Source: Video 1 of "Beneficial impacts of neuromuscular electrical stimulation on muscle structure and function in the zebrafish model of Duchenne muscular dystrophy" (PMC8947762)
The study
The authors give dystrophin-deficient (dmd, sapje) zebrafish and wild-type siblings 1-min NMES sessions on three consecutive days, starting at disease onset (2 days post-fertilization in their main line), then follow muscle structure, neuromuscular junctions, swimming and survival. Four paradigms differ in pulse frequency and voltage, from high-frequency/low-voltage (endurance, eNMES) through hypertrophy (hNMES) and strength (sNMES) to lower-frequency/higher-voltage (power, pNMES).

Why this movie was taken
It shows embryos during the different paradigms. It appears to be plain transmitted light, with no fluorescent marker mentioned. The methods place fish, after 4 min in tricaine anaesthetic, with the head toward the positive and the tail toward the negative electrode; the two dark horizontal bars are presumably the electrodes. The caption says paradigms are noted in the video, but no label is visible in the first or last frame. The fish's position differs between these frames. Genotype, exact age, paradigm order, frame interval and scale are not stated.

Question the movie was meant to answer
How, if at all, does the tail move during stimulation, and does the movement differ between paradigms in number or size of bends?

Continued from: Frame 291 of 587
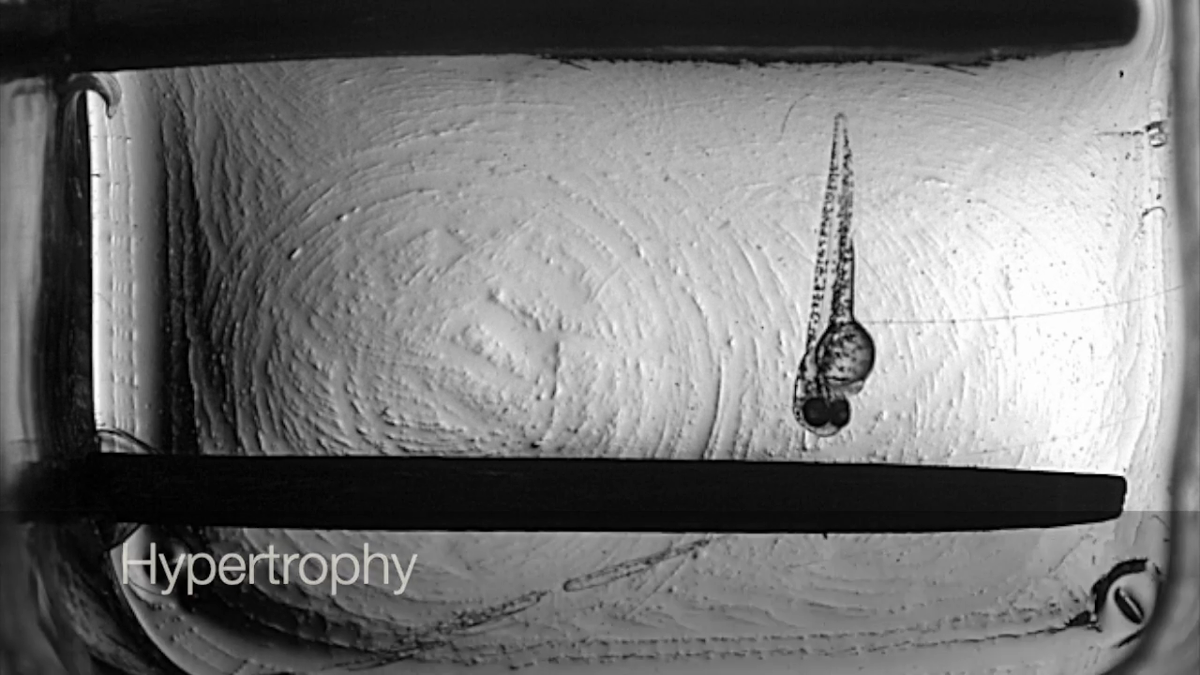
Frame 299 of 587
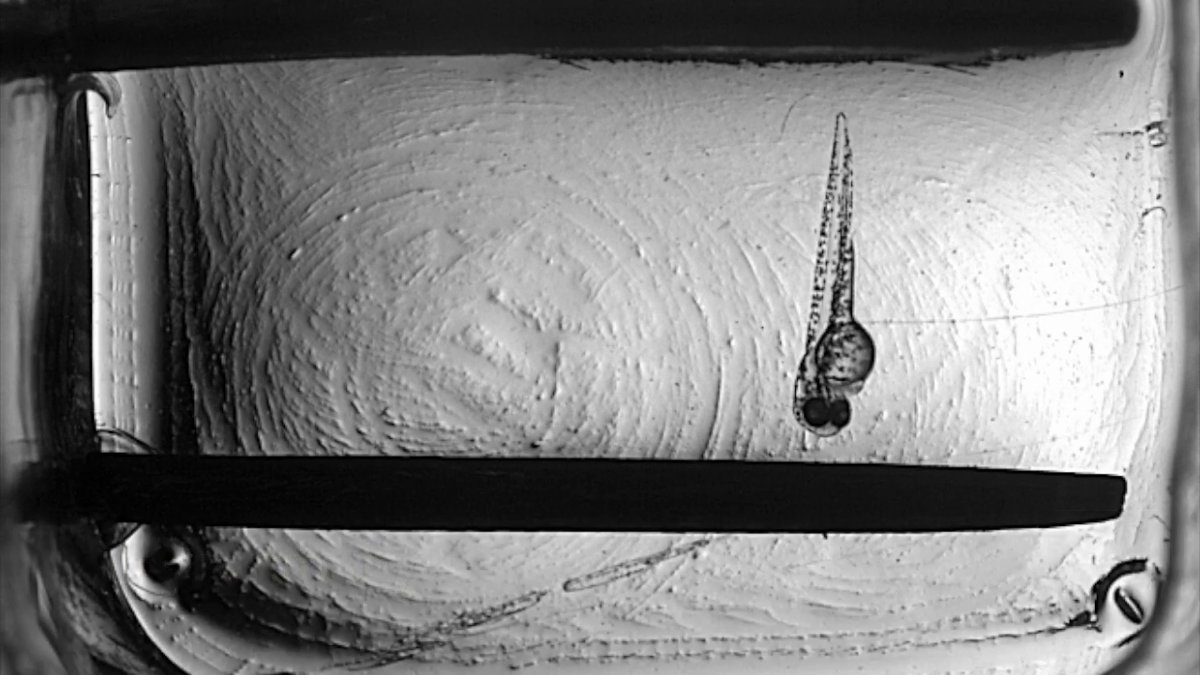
The trunk and tail muscle of the hNMES fish gives one more faint movement and then relaxes. In the image spanning frames 291 to 296 the tail and trunk outline is slightly smeared while the head and yolk stay sharp, and by frame 297 it is sharp again. The smear is weaker than that near frame 279, so this is probably a smaller twitch, or one caught mostly in its recovery.

It follows the previous smear after one sharp image, so twitches here can come close together, with the fibres relaxing between them. The fish ends the interval straight, with no bend held.

The hypertrophy title has now gone, so this recording is probably about to end. If pulses were on throughout, hNMES moved the body often but only slightly, perhaps because relatively few fibres were activated, or because both sides contracted almost equally. Stimulation itself is not visible, so this remains provisional.

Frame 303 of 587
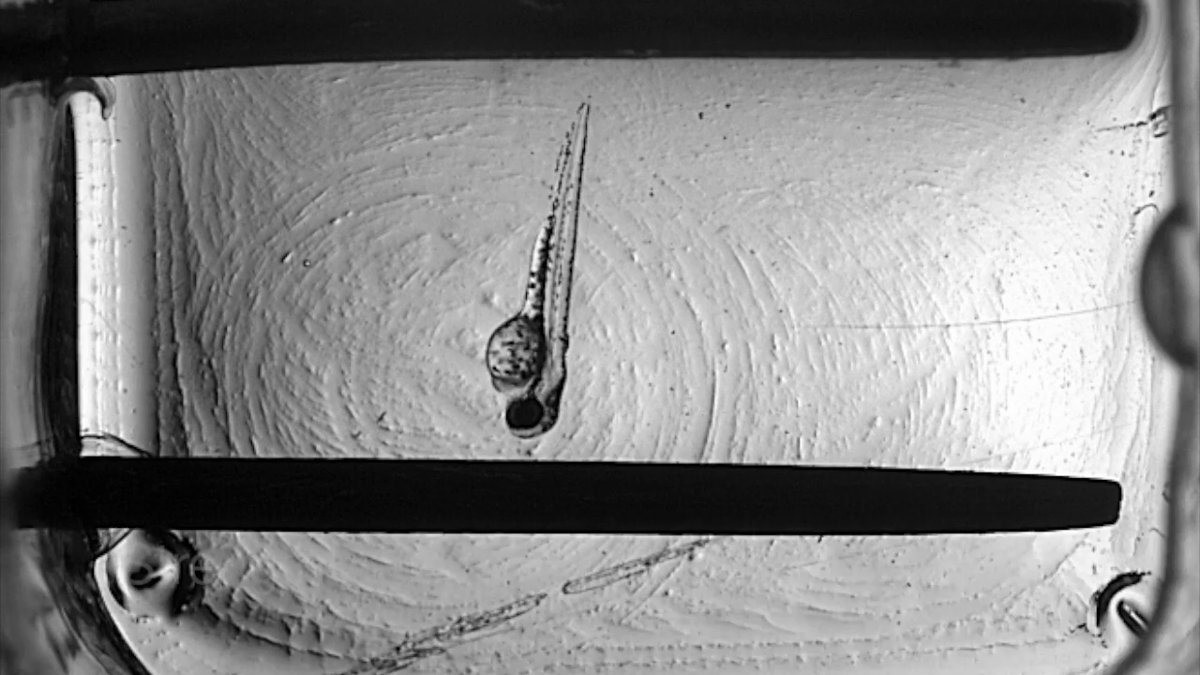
The trunk and tail muscle gives its largest contraction of the movie so far, in a new recording of what is probably another fish. At frame 302 the tail tip is smeared and displaced toward the yolk side by about 5% of body length, the head dips the same way, and the trunk bulges dorsally, while the yolk hardly moves. In the next image the body is nearly straight. Both ends moving together against the trunk, and recovering by the next image, fits a brief twitch, with elastic recoil of the notochord and skin helping straighten the tail as calcium is cleared from the fibres. Drift would not curve the body and undo it.

The fish lies largely on its side, so a left-right bend probably runs partly toward or away from the camera and looks smaller than it is. A pulse is the likely trigger, though a spontaneous twitch remains possible until bends repeat. If the series is in order this is strength (sNMES), but no title confirms it. The tip excursion is several times larger than the hNMES bends.

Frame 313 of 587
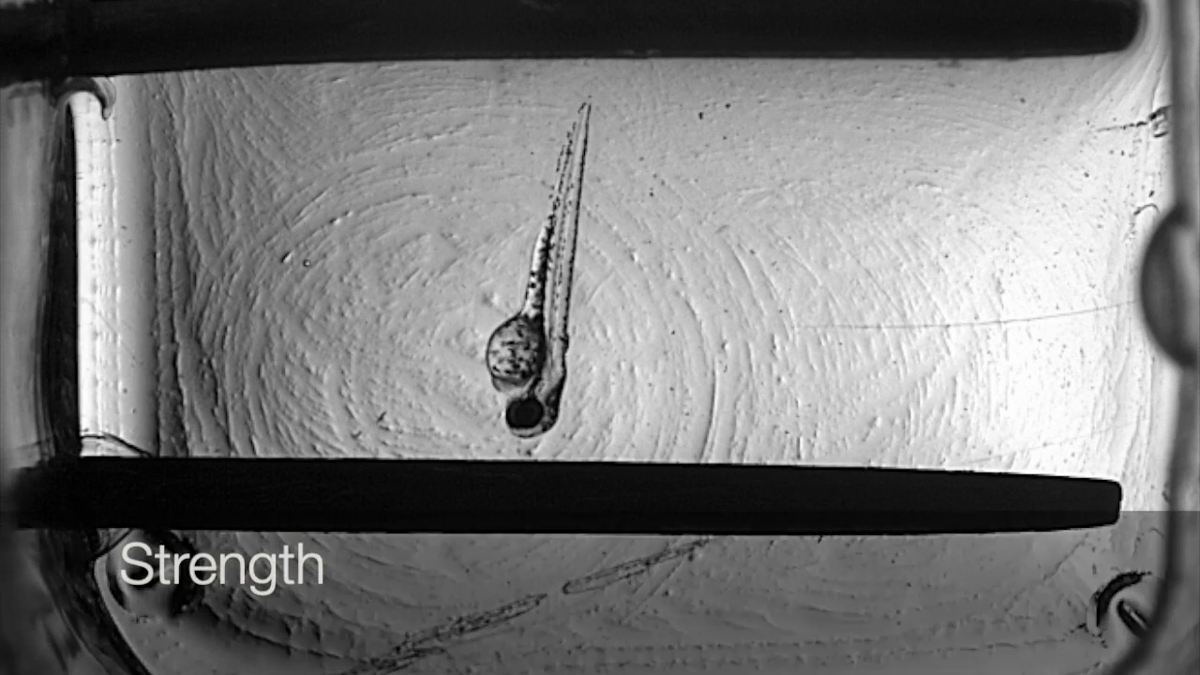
The trunk and tail muscle of this fish has relaxed and stays relaxed: yolk and head hold the same line after the twitch, and the tail tip eases back by only about 0.3% of body length, so recovery was nearly complete by frame 303. The fibres probably cleared most of their calcium by then, leaving no visible held contraction.

The title now confirms strength (sNMES), so the largest bend so far belongs to a higher-voltage, lower-frequency paradigm than the two before it. That fits stronger pulses activating more fibres, probably directly, because in 3-day larvae tricaine spared contraction evoked by field pulses even though it stopped natural movement [PMC4121177]. One twitch cannot establish the difference.

The quiet that follows suggests separate contractions with full relaxation between them, rather than a fused one, but it spans only two separate images. If pulses caused the bend, they either come further apart than this, or some evoke no visible bend. Repetition is still needed to rule out a spontaneous twitch.

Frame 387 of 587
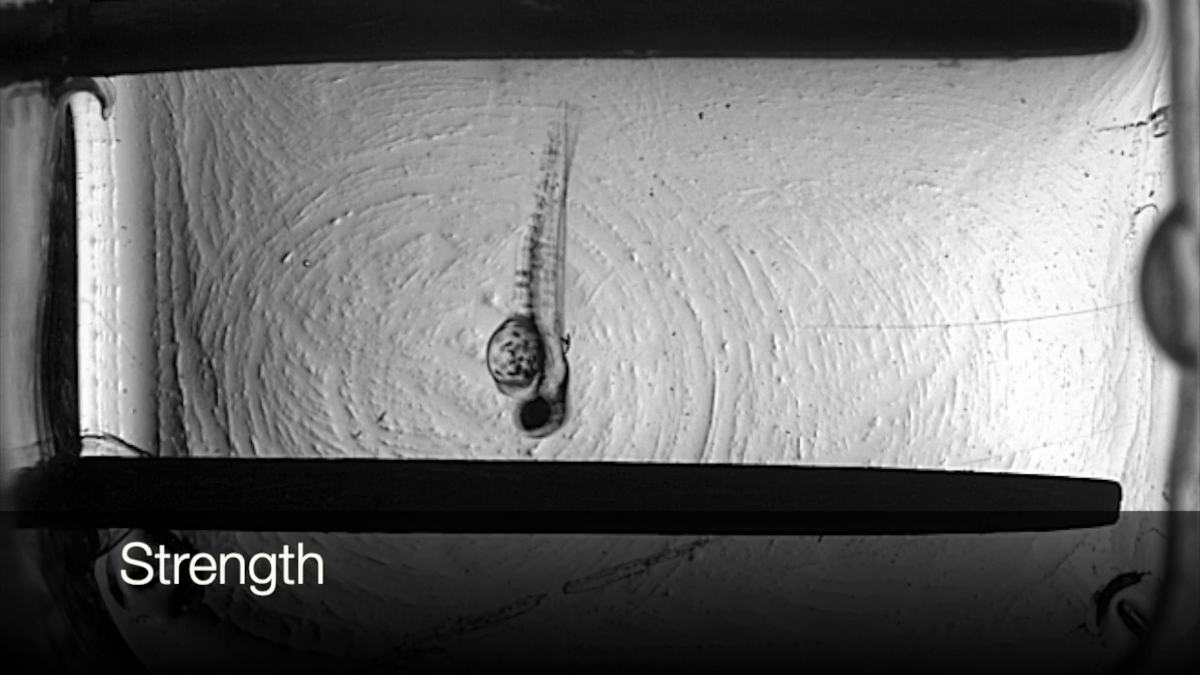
The trunk and tail muscle now twitches repeatedly and rhythmically. The tail smears at frames 321, 345, 369 and 387, roughly every fourth recorded image, and is sharp and nearly straight in the images between. Regular repetition under tricaine makes pulses a much likelier trigger than spontaneous movement, and the straight postures between show that the fibres relax rather than fuse. The true rate could be higher if some twitches fall between recorded images.

The direction of the bend changes. At 321 the tail and head swing toward the yolk side and the trunk bulges dorsally, as in the first twitch; at 345, 369 and 387 the body curves less strongly the other way. In a fish lying mostly on its side, such reversals fit sideways bends to left and right, seen obliquely, better than ventral muscle always winning.

The fish turns about 5 degrees in all, tail tip toward the yolk side, in steps that follow twitches, with most of the turn after the one at 369. Unequal contractions therefore probably push it round. These bends are larger than the small, frequent ones in hNMES, as expected if higher voltage activates more fibres, though fish and position differ too.

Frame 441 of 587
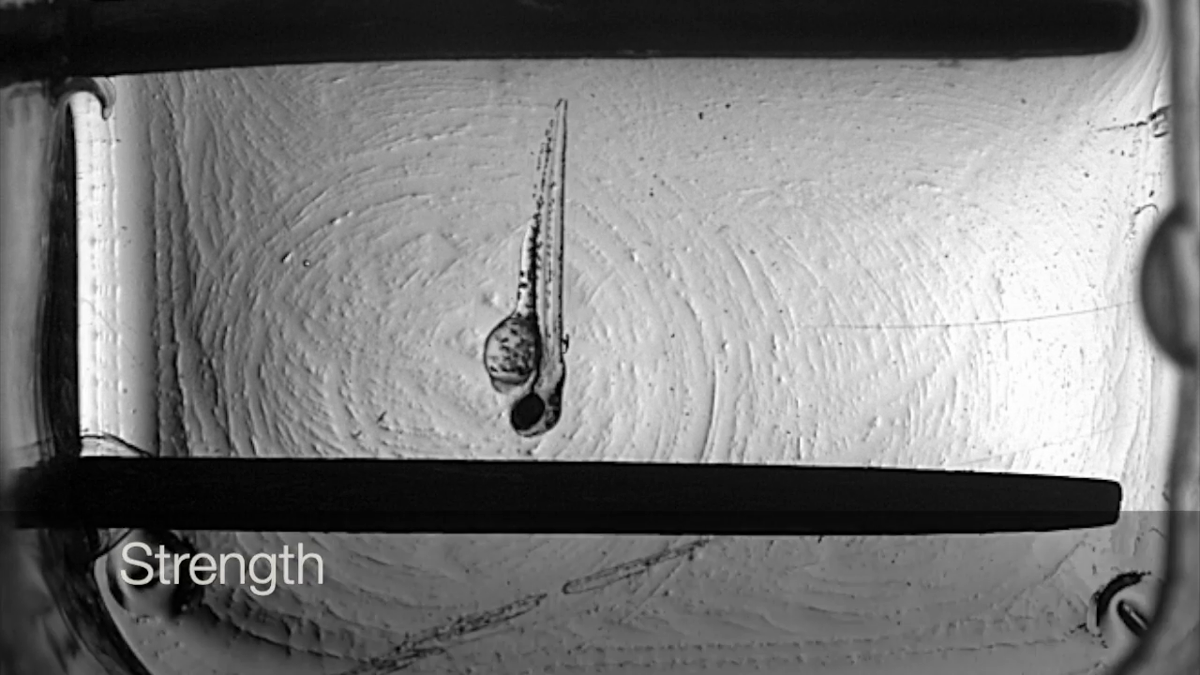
The trunk and tail muscle of the sNMES fish keeps twitching at the same rhythm, at frames 387, 411 and 435, again about four recorded images apart. The first takes longer to settle: in the image after it the tail is still slightly blurred and off its line, and it is sharp and straight only from about frame 399. The twitch may straddle two images, or the tail may swing briefly past its resting line. After the twitch at 411 the fibres relax fully before the next begins.

At 411 and 435 the tail end swings toward the yolk side, by about 4% and 6% of body length, with the head dipping the same way and the trunk bulging or staying nearer its line. The 387 twitch curved the other way. Neither side is therefore consistently dominant, as would happen if a pulse activates both sides and small differences decide which wins.

The resting posture changes little between these twitches, so the earlier slow turn has largely stopped and each twitch need not turn the fish.

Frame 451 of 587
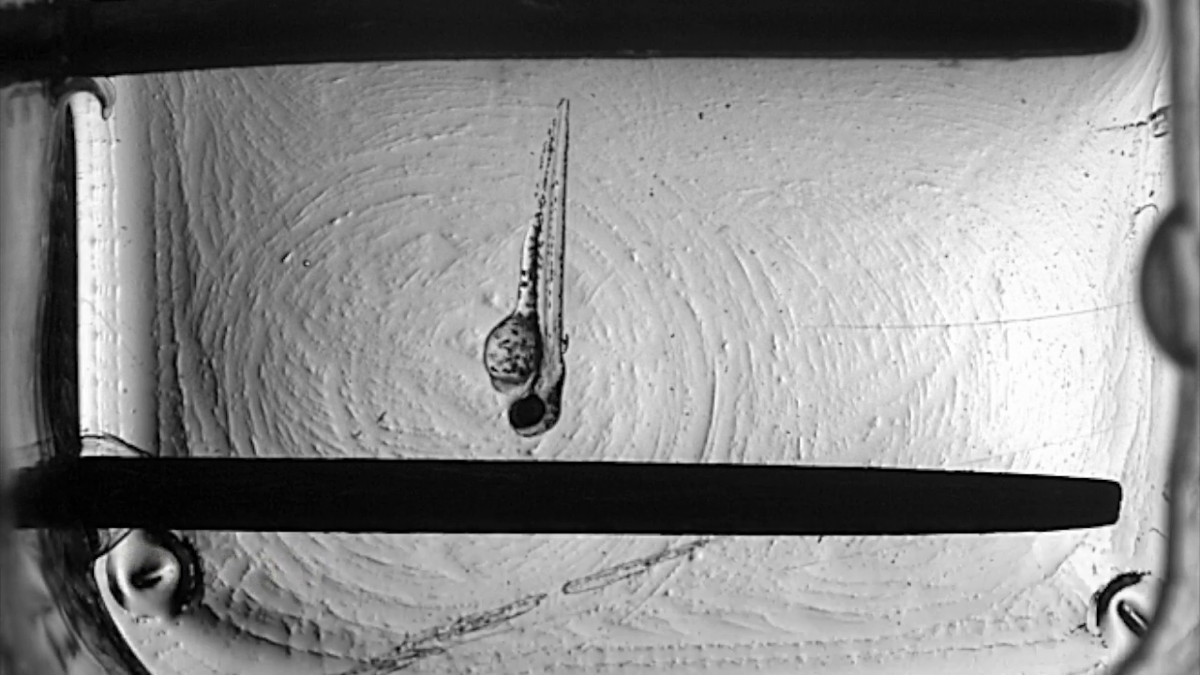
The sNMES fish's trunk and tail muscle is finishing its relaxation after the last twitch. The tail is already sharp but still lies slightly toward the yolk side, and in the second half of the interval it returns by about 0.7% of body length to its resting line while the head and yolk stay almost still. The fibres then carry no visible residual contraction, and the notochord and skin probably supply this last recoil.

The interval holds only two separate images, fewer than the usual gap between twitches, so its quiet is what the rhythm predicts. It supports discrete twitches with near-complete relaxation between them, probably because lower-frequency pulses give the fibres time to clear calcium.

The strength title has now gone, so this recording is probably about to end.

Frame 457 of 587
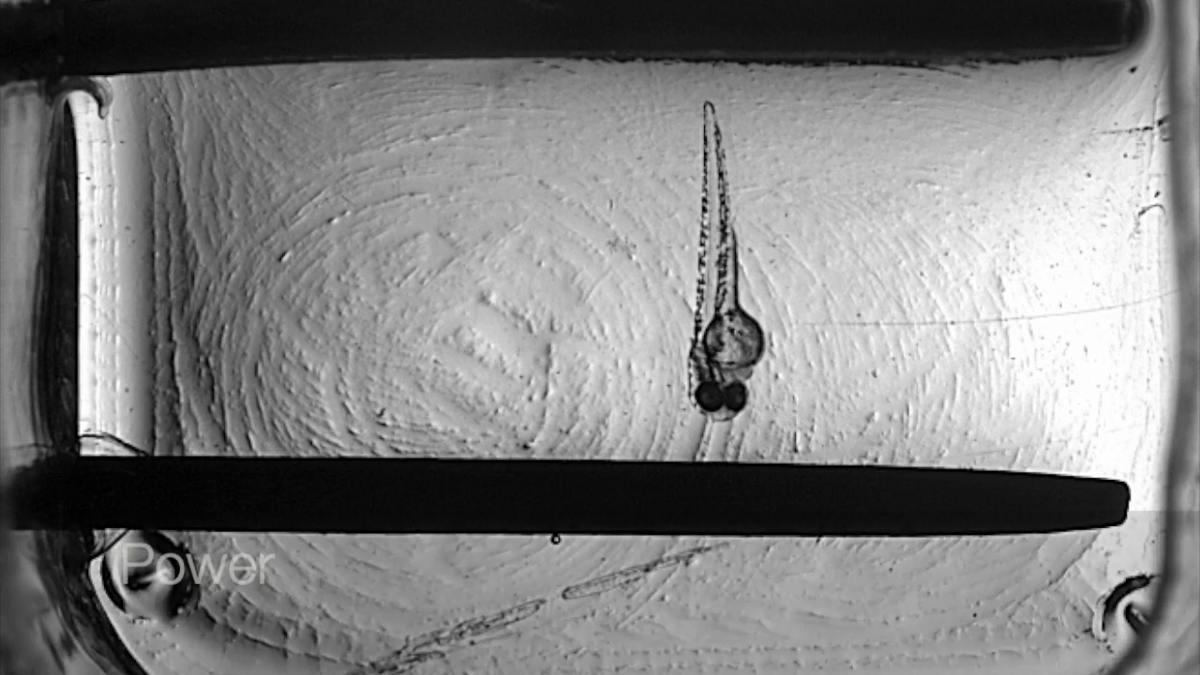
The trunk and tail muscle of a new fish, probably a different one, is relaxed. The sNMES recording ended without another visible twitch, and here the tail stays straight and sharp while head and yolk hold their place. The emerging title names it power (pNMES), the lowest-frequency, highest-voltage end of the range. sNMES stayed straight this long between twitches, so these frames, which hold only two separate images, are a resting baseline and cannot show whether pulses have begun.

If higher voltage activates more fibres, bends should be at least as large as in sNMES, and slower pulses should space them further apart, with full relaxation between.

Both eyes show, so this fish lies rolled partly off its side, much as the hNMES fish did. That makes those two recordings the fairer comparison of bend size, because tilt should shrink the apparent bends in both.

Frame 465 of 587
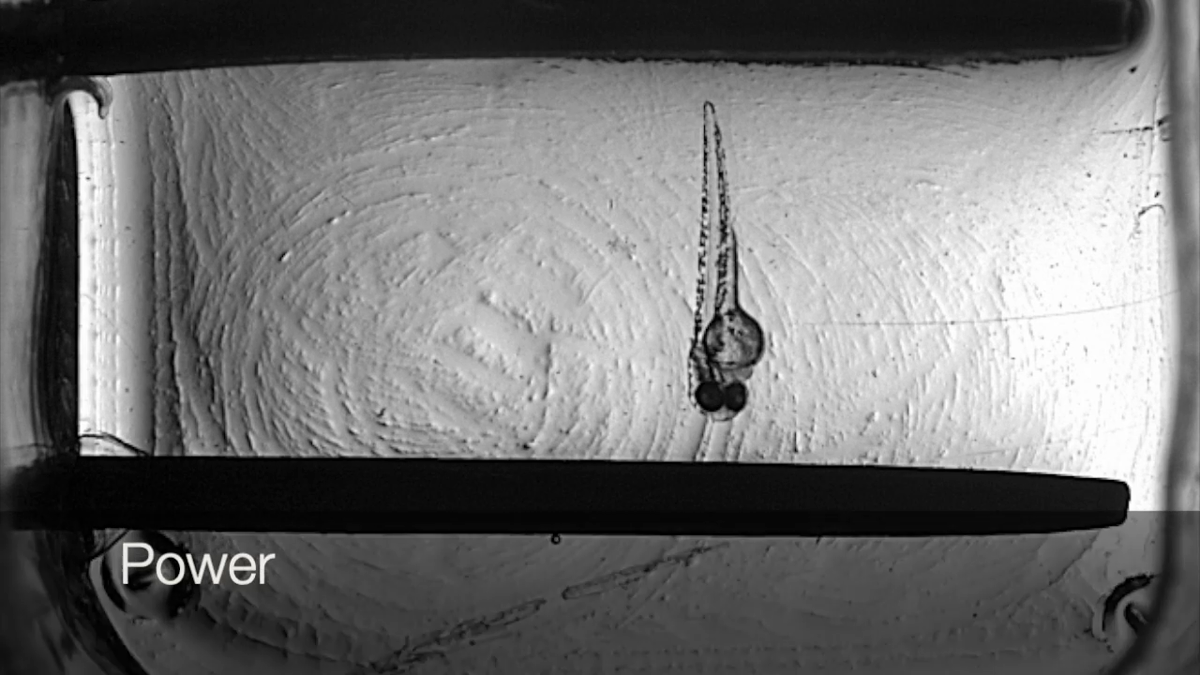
The trunk and tail muscle of the pNMES fish stays relaxed: the tail remains straight and sharp, and the head and yolk do not move at all between the recorded images. No contraction is being held, and there are none of the small position changes that ran through the hNMES recording.

The fish has now been still for three recorded images, no longer than the usual gap between sNMES twitches. That would fit lower-frequency pulses spaced further apart, but pulses that have not yet begun would look the same. Weak stimulation is a less attractive explanation, since power uses the highest voltage and should probably activate fibres at least as well as sNMES did. The first bend, if one comes, will be more informative than this pause.

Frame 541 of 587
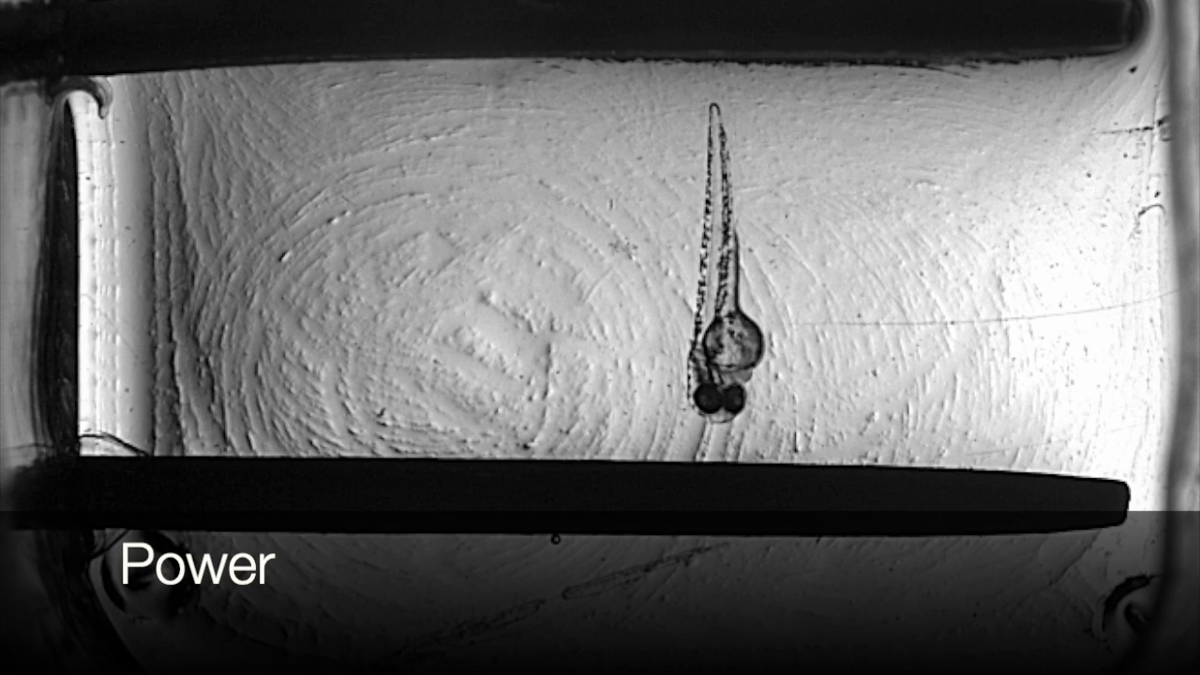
The pNMES fish's trunk and tail muscle twitches once and then rests for a long time. At frames 468 to 473 the trunk and tail are smeared, the tail end swinging toward the yolk side by about 3% of body length while the trunk behind the yolk moves dorsally and the head shifts slightly with the tail. By frame 474 the body is straight and sharp again, so the fibres contracted briefly and relaxed fully. The tail is left resting about 1.5% of body length nearer the yolk side.

The fish then stays straight through about eleven recorded images, with only a barely measurable settling. That is far longer than the three straight images usual between sNMES twitches, and fits lower-frequency pulses giving well-separated contractions.

The bend is clearly larger than the hNMES ones in a similarly rolled fish, which fits higher voltage activating more fibres. It is smaller than the largest seen in sNMES, but smear and the different tilt keep the two from being ranked.

